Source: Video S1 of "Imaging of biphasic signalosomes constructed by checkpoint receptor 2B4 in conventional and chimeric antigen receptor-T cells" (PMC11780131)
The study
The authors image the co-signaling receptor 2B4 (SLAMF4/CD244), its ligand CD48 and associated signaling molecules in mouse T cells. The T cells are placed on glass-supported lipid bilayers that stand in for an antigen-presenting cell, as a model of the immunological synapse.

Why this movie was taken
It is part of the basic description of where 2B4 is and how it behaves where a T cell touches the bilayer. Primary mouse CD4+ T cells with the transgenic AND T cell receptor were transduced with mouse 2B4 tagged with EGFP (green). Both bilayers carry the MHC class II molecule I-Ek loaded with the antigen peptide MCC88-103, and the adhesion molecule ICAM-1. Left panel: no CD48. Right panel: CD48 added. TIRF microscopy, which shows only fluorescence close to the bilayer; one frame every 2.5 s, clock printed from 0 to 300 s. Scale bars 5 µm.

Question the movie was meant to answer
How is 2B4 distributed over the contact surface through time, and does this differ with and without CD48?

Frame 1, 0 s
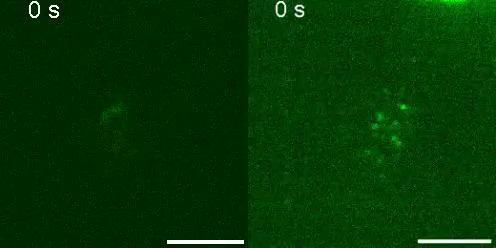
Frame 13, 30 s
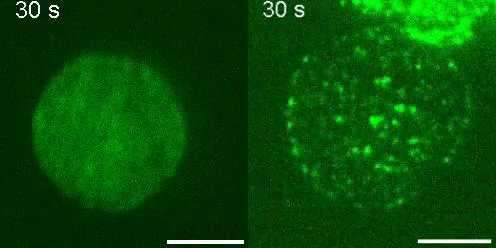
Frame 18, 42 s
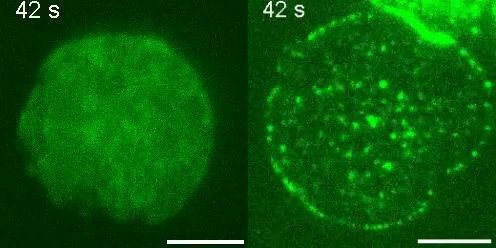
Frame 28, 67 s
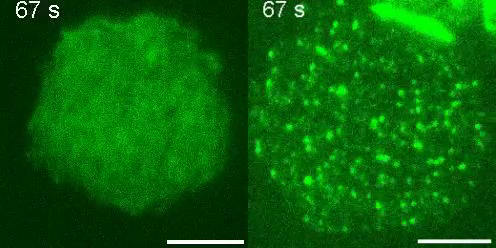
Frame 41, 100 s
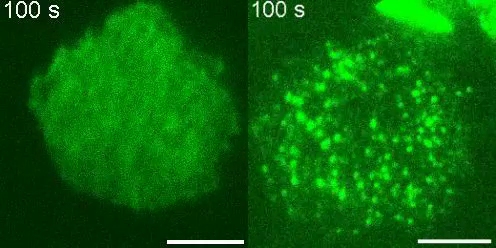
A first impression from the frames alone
A smooth 2B4 arc at the leading edge becomes a beaded line that travels outward with the edge and breaks up when spreading stops. Seen: at 25 s one edge carries a smooth arc. By 30-32 s the rim is a row of puncta, at 42 s beads outline most of the contact several micrometres farther out in places, and by 60 s the line is mostly separate puncta. The no-CD48 cell has edge folds at 25 s but no beaded rim at 42 s. Inference: either clusters nucleate continuously as fresh membrane meets free CD48, or 2B4-CD48 complexes are pushed ahead of the lamellipodium. The second would mean outward transport before the inward phase. The zone behind the rim holds mostly small puncta, so many rim clusters may dissolve or stay with the edge.

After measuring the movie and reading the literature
Receptor line travels with a T cell's edge
In the one T cell filmed spreading on a surface carrying CD48, its receptor 2B4 gathers into a thin beaded line that travels outward with the advancing edge and dims at places the edge has passed, whereas the one matching cell without CD48 shows no such line.

Not tested here: cause. There is no membrane dye, CD48 image or actin image, and only one spreading cell per condition.

A T cell meeting an antigen-bearing surface flattens outward, then draws receptors inward. For 2B4 the paper describes the second part: clusters form at the new contact and migrate to the centre. The movie also shows what happens at the edge in the first minute.

On CD48 an arc of 2B4 appears by about 20 s and becomes a beaded outline of most of the contact by 37-42 s. The edge advances about 0.12 um/s until about 40 s, and the line keeps pace 0.3 um inside it. The rim outshines the zone behind it in 14 of 16 sectors, against 0 of 16 without CD48. It fades to parity at 57-65 s, some 10 s after the main advance ends. The observation is confirmed in this cell, though 'smooth becoming beaded' is partly the line getting brighter.

Total rim signal grows 2.6-fold during advance, so the line gains receptor. Places the edge has swept are dimmer 5 s later in 15 of 16 sectors, by a median 42% (28% with a wider window); without CD48 they are dimmer in 0 of 15. So during advance the clusters are not simply left behind. Where the edge stops, the outward trace turns inward clearly in 4 of 13 directions; others stay outward, one is flat and four could not be followed.

The reader offered repeated birth or complexes pushed with the edge. The pattern moves outward, but the data do not settle which. Beads have partners at the edge-moving position above chance after one frame (0.41 v 0.31), which favours riding, but not after two to four frames, which fits turnover or lost tracking. Correlating rim profiles did not favour riding either. I lean to a refilled capture zone, about 50%, with riding at 30%. Closer membrane at the edge remains possible.

The CAR movie has brief arcs, no beaded line, and is a different receptor and ligand.

The source does not report or visibly plot it: Figure 1A skips 35-50 s, Figure 1B shows no outward rim track, and the bilayer images in Figures S1 and S3 are at 2 min or later. The sequence has precedent: Fc receptor clusters in macrophages ride the advancing edge and reverse at full extension, and TCR clusters can move outward, more slowly, within T cell synapses. What is left is a new receptor in a known sequence, with measured dimming behind the front, in one cell.

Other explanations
(1) Persistent clusters riding the edge, as for Fc receptors: 30%. For: one-frame co-movement; continuous outward ridges in some sectors; dimming behind also fits. Against: no bead identity beyond one frame, but 2.5 s sampling with 0.7 um spacing cannot exclude it. Growth of the line needs added receptor either way.
(2) Membrane-bilayer distance, edge closer than the membrane behind: 15%. For: early arcs around non-contact areas in the no-CD48 and CAR cells. Against: 0 of 16 sectors without CD48; clusters are visible behind the CD48 rim. The needed membrane dye is missing.
(3) Display or compression artefact: under 5%. The line moves with the edge over many frames and is absent in the other panel of the same file.
(4) Clusters made at the edge and left behind during advance: disfavoured, 15 of 16 sectors dim.

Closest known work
Nearest, opened: PMC4789268, Fc-gamma receptor on macrophages, IgG bilayer, TIRF. Same: clusters decorate the advancing edge, move out with it, then leave it and move inward at maximum extension; authors liken it to TCR and BCR. Differs: receptor, ligand and cell; clusters there were tracked individually. Left as new: the 2B4-CD48 case in a T cell, with a no-ligand cell beside it, and measured dimming behind the front.
PMC12936205 (opened, passages): TCR microclusters in primary T cells move outward at ~38 nm/s on WASP-linked actin waves, from anywhere in the synapse. Same: outward receptor movement in primary T cells. Differs: not tied to the spreading edge, about a third of the speed here.
PMC11780131 (source, opened): centripetal only.
PMC8318000, PMC10705906, PMC3421155: abstract openings only; BCR/TCR clusters and actin-driven spreading. No report of 2B4/CD48 at a leading edge came up; CD2-CD58 ring searches gave no match in this index, which does not exclude one elsewhere.

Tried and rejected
First edge tracer locked on central clusters, replaced. Rim correlation did not favour riding over a fixed frame (0.29 v 0.33 at one frame, sampling bands overlap). First spot-partner test had a biased null, redone by permutation. Spot tracking gave too few rim-born tracks of 5+ frames (0-4 per 7.5 s) to rank birth sites. Ridge following failed in 4 of 13 directions. CAR measurement crashed, redone. Rejected: a uniform reversal round the cell; reading the dimming as proof of turnover. Passage loss rechecked per sector with a wider window: smaller (28%) and one sector of 16 opposite (+23 to +44%).

